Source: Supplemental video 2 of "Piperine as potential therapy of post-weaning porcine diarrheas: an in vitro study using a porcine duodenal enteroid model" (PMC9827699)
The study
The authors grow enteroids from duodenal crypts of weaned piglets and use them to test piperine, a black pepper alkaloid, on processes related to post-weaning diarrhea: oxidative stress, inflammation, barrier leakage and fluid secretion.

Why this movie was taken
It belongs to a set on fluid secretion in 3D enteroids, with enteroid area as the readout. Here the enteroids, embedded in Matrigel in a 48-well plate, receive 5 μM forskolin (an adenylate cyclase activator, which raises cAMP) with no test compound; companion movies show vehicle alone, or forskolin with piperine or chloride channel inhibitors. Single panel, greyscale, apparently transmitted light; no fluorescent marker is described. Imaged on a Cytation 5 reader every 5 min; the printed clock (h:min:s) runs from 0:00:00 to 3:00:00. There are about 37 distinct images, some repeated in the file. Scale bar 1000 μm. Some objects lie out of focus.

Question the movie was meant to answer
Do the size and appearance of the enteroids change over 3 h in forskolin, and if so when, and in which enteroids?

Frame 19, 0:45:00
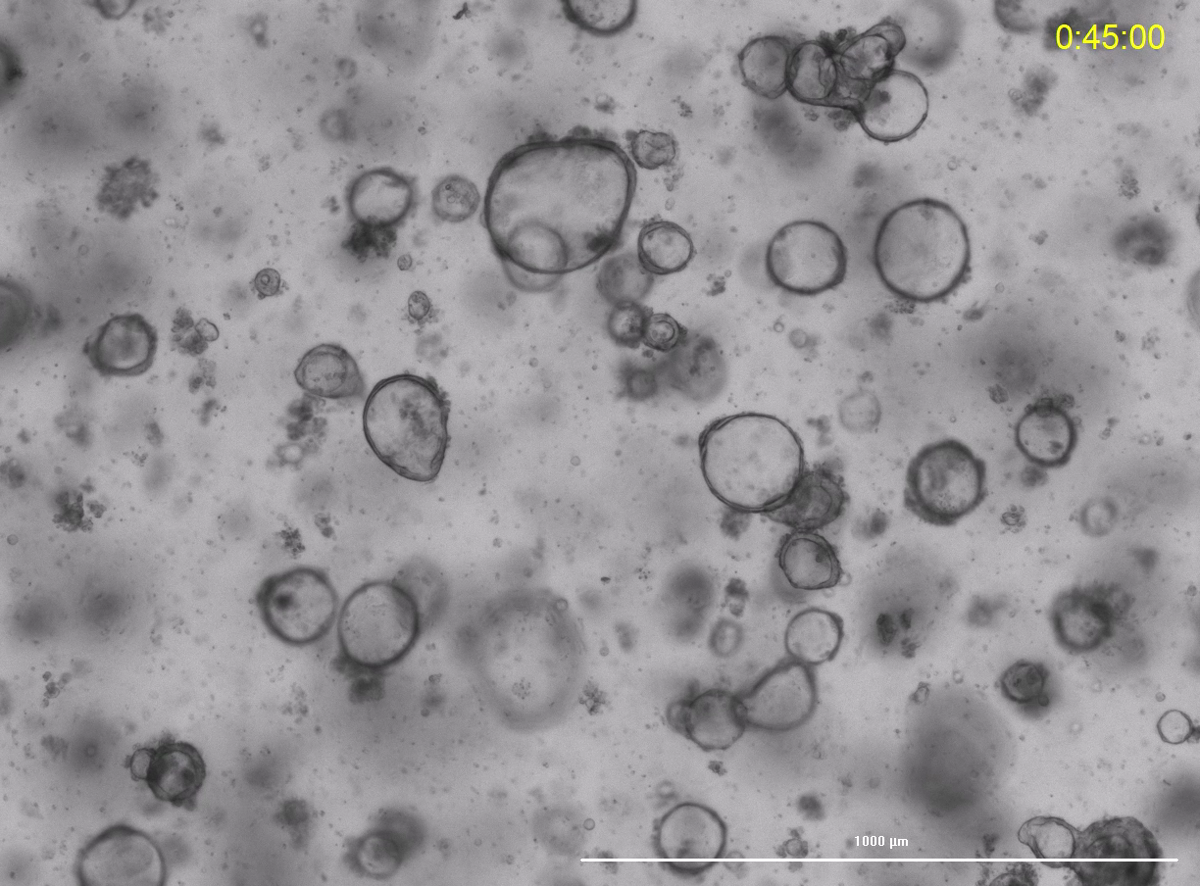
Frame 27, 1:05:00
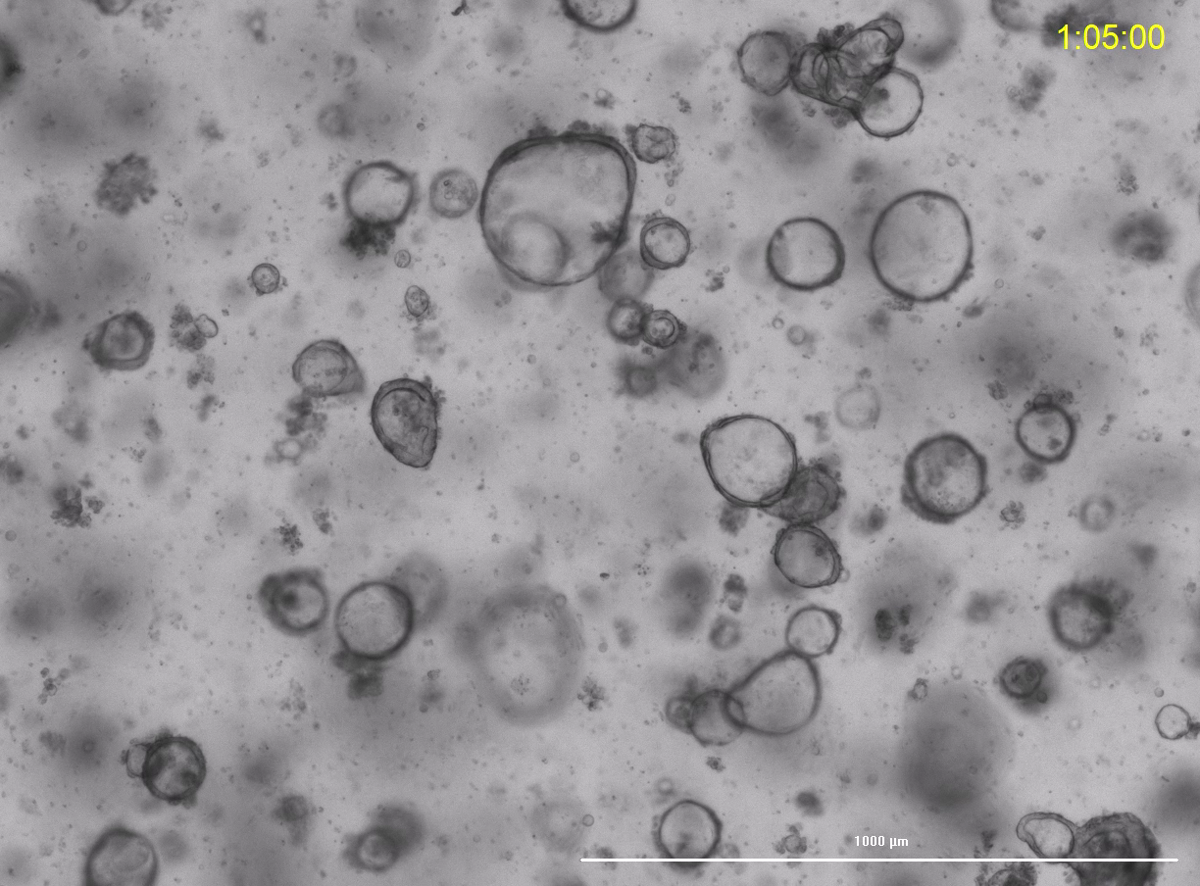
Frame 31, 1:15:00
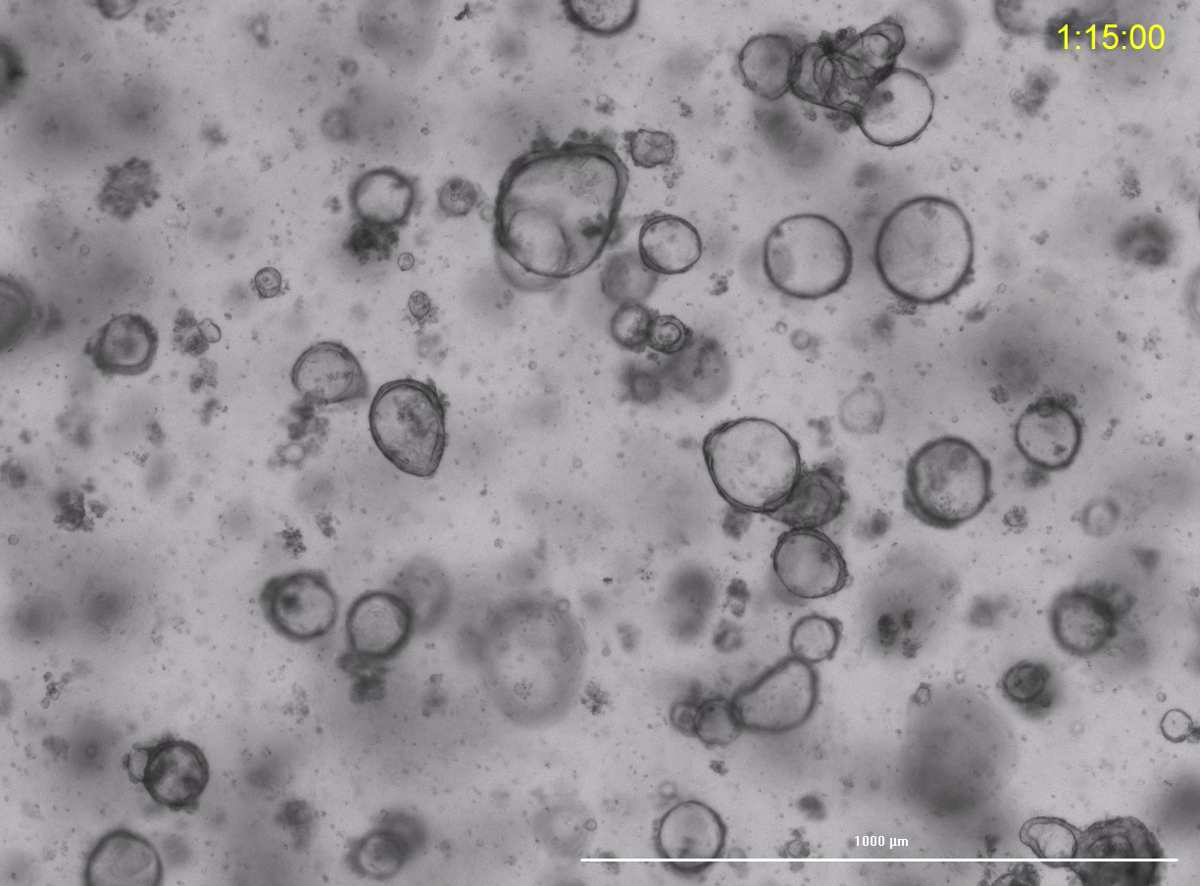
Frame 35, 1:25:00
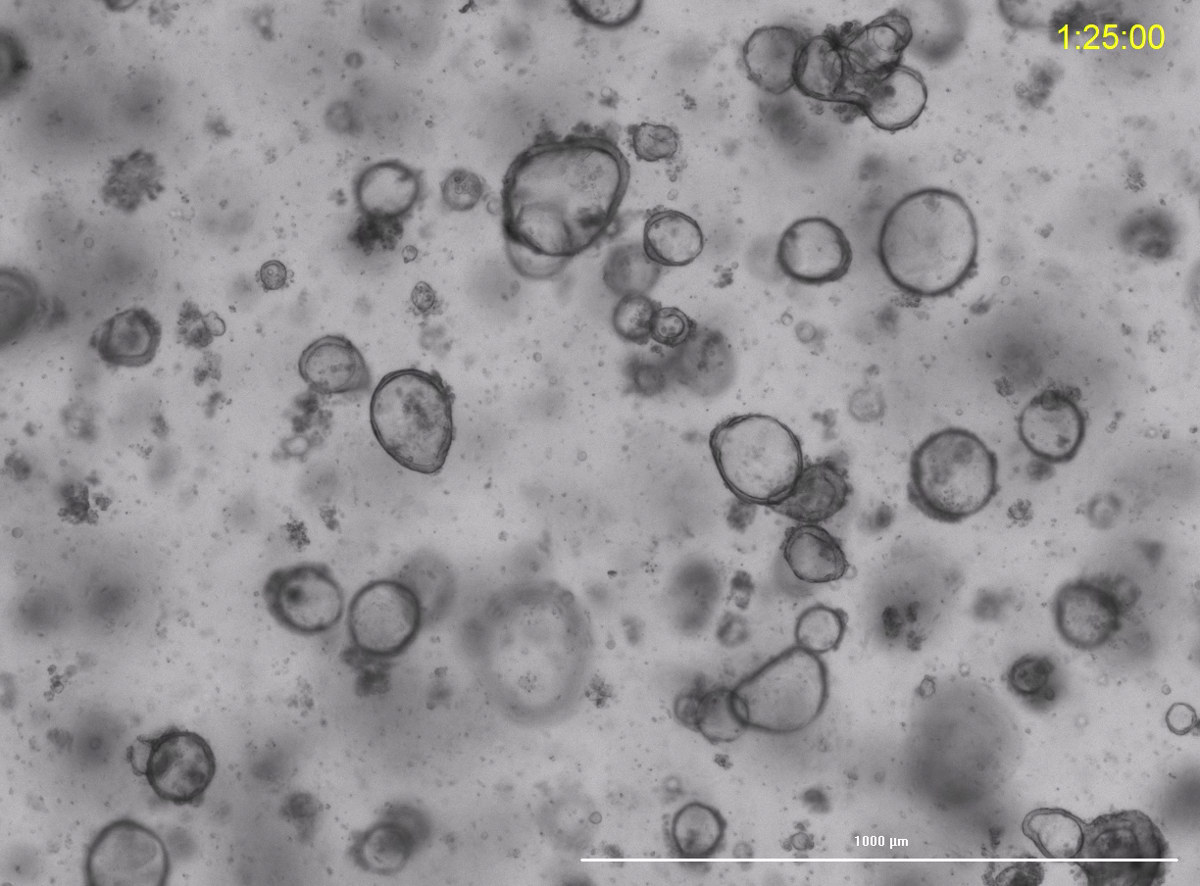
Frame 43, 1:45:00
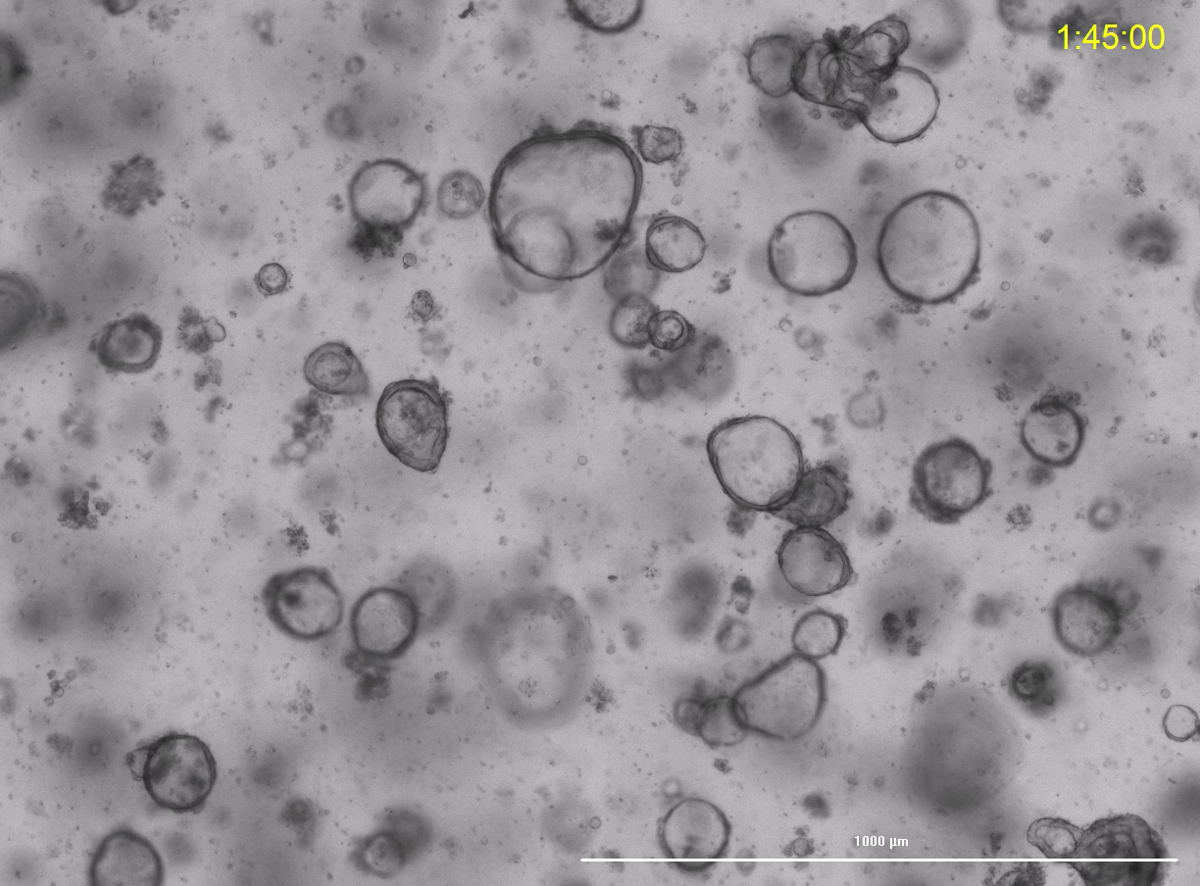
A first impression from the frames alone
Individual enteroids run as unsynchronised relaxation oscillators: slow filling, quick partial emptying, refilling. Frames: from about 0:35 each sac fills over tens of minutes, loses roughly 20-70% of its volume (usually in 5-10 min), thickens its wall and refills, while neighbours in the same forskolin do the opposite. Established: raised cAMP drives anion and fluid secretion, and similar burst-and-reswell behaviour is reported in other porcine spheroids (PMC8235647), so the cycle itself is not wholly new. Inference: continuous secretion combined with a pressure-operated, resealing leak. The background expects area to report secretion, but after about 0:40 mean area also depends on venting frequency.

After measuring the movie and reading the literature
Swollen pig gut organoids repeatedly deflate and refill
In one forskolin movie, 13 of 15 tracked pig gut organoids swelled and then two or more times lost roughly a third of their volume, mostly within 5-10 minutes, and then usually refilled, each on its own irregular schedule.

Forskolin makes these porcine duodenal enteroids secrete into a closed lumen, and the paper reads that as area at 3 h. The first reader saw single enteroids deflate and refill repeatedly, out of step with neighbours.

The cause comes with a caveat first: nothing here marks luminal fluid or junctions, so leak and reabsorption cannot be separated.

The observation holds in this movie. After registering 37 distinct images I traced 15 in-focus enteroids, including all those named. Mean area reaches 2.0x at 35 min. Thirteen of 15 then show saw-teeth: 59 declines in all (57 from 35 min), median volume loss 32%, 53 of 59 complete within 10 min, median refill 25 min. Onsets are no more clustered than in shifted records (p=0.32). Intervals are irregular, and two slow swellers have no qualifying event. Focus or drift does not explain it: the wall band is wider after the drop in 32 of 35 measured events, and nearby gel appears to move with the wall, while neighbours do the opposite.

Cycling repeats in forskolin with CFTRinh-172 (10 of 10) and DIDS (12 of 13), though some outlines there are loose, and no credible event occurs in vehicle, STa or forskolin with piperine (0 of 10 each). STa and piperine enteroids stayed below 1.6x. This suggests a link with strong swelling, from one movie per condition, but it is not a simple threshold: one blurred vehicle object reached 1.9x, one DIDS enteroid 1.8x and two main-movie enteroids 2.0-2.3x without an event, while pear2 cycled below 1.5x.

A stretch-limited, resealing leak is the best inference, about 65%. Peaks vary less than troughs in 10 of 12 enteroids, but larger losses predict longer refilling only as a trend (p=0.06), and filling slows with time. Debris stays inside one enteroid through two collapses, so a wide rupture is unlikely there; this also fits reabsorption, and the outflow is only a few times the filling flux.

Mean area stays between about 1.7x and 2.2x after 35 min, although summed filling is typically 3.6 times net gain (range 1.1-23, raised by noise). Whether this altered the published drug ranking is untested; no venting was seen with piperine.

The paper does not describe or plot this; Figs 6 and 7 give 3-h values only, and the supplement holds blots. The kind is known: PMC8235647 reports bursting and reswelling in porcine spheroids, and PMC7903752 models size oscillations in pancreas organoids. What is left as new is the repeat rate, size and lack of detectable synchrony in forskolin: a useful assay caution, modest as biology.

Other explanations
1. Abrupt reabsorption: about 15%. For: debris retained; apparent outflow (median peak 9, up to 28 ul/cm2/h) is only a few-fold above initial filling (median 4.6), so speed does not exclude it. Against: single enteroids would have to reverse transport suddenly and repeatedly under constant forskolin. Outflow is a lower bound at 5-min sampling.
2. Active wall contraction driving expulsion: about 12%. Wall thickening fits passive recoil and contraction alike; fluid must still leave, so it may combine with a leak.
3. Focus, drift, rotation or tracing artefact: under 3% for the main events; 15-20% or early events may be tracing errors.
4. Fluid moving between touching compartments: about 5%; possible for sac and pear2, not isolated cysts.

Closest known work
Nearest: PMC8235647 (opened). Porcine spheroids given guanylin or ETEC enterotoxin suddenly collapse when the layer cannot stretch further, release fluid and swell again; Additional file 2 is titled as a duodenal spheroid that retains swelling after bursting; bursting is also cited for mouse and human enteroids. Same: tissue, burst and reswell, explanation. Differs: guanylin; one illustrated burst; no repeat rate or loss size in the passages read.
PMC7903752 (opened): pancreas and cholangiocarcinoma organoids show size oscillation (inflate, sudden collapse, re-expand) over days, modelled as osmotic influx with rupture above a stretch limit; cites Ruiz-Herrero et al. Differs: tissue, days, no secretagogue.
PMC8664257 (abstract only): inflation-deflation cycles in Hydra spheroids.
PMC11999871 (opened): lumen volume in intestinal organoids; cites Tallapragada 2021, PMC8419000, which could not be opened and might narrow the novelty further.
Left as new: repeat count, size, timing and lack of detectable synchrony in forskolin-treated porcine enteroids.

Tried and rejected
Field-wide synchronous cause: not detected. Regular period: rejected, interval CV 0.17-0.66. Strict threshold-reset rule: only a trend, p=0.06. A fixed distension threshold shared by all enteroids: contradicted by c620, c770, d885 and v590 (swollen, no event) and by pear2 (cycling below 1.5x). Outflow speed as proof of a leak: rejected. Wide rupture ejecting contents: no support in the one enteroid with clear debris. Not opened, because the five-movie limit was used: forskolin+GlyH-101 and the remaining vehicle and STa-inhibitor movies. My selected in-focus enteroids should not be compared with the Fig. 6 means.

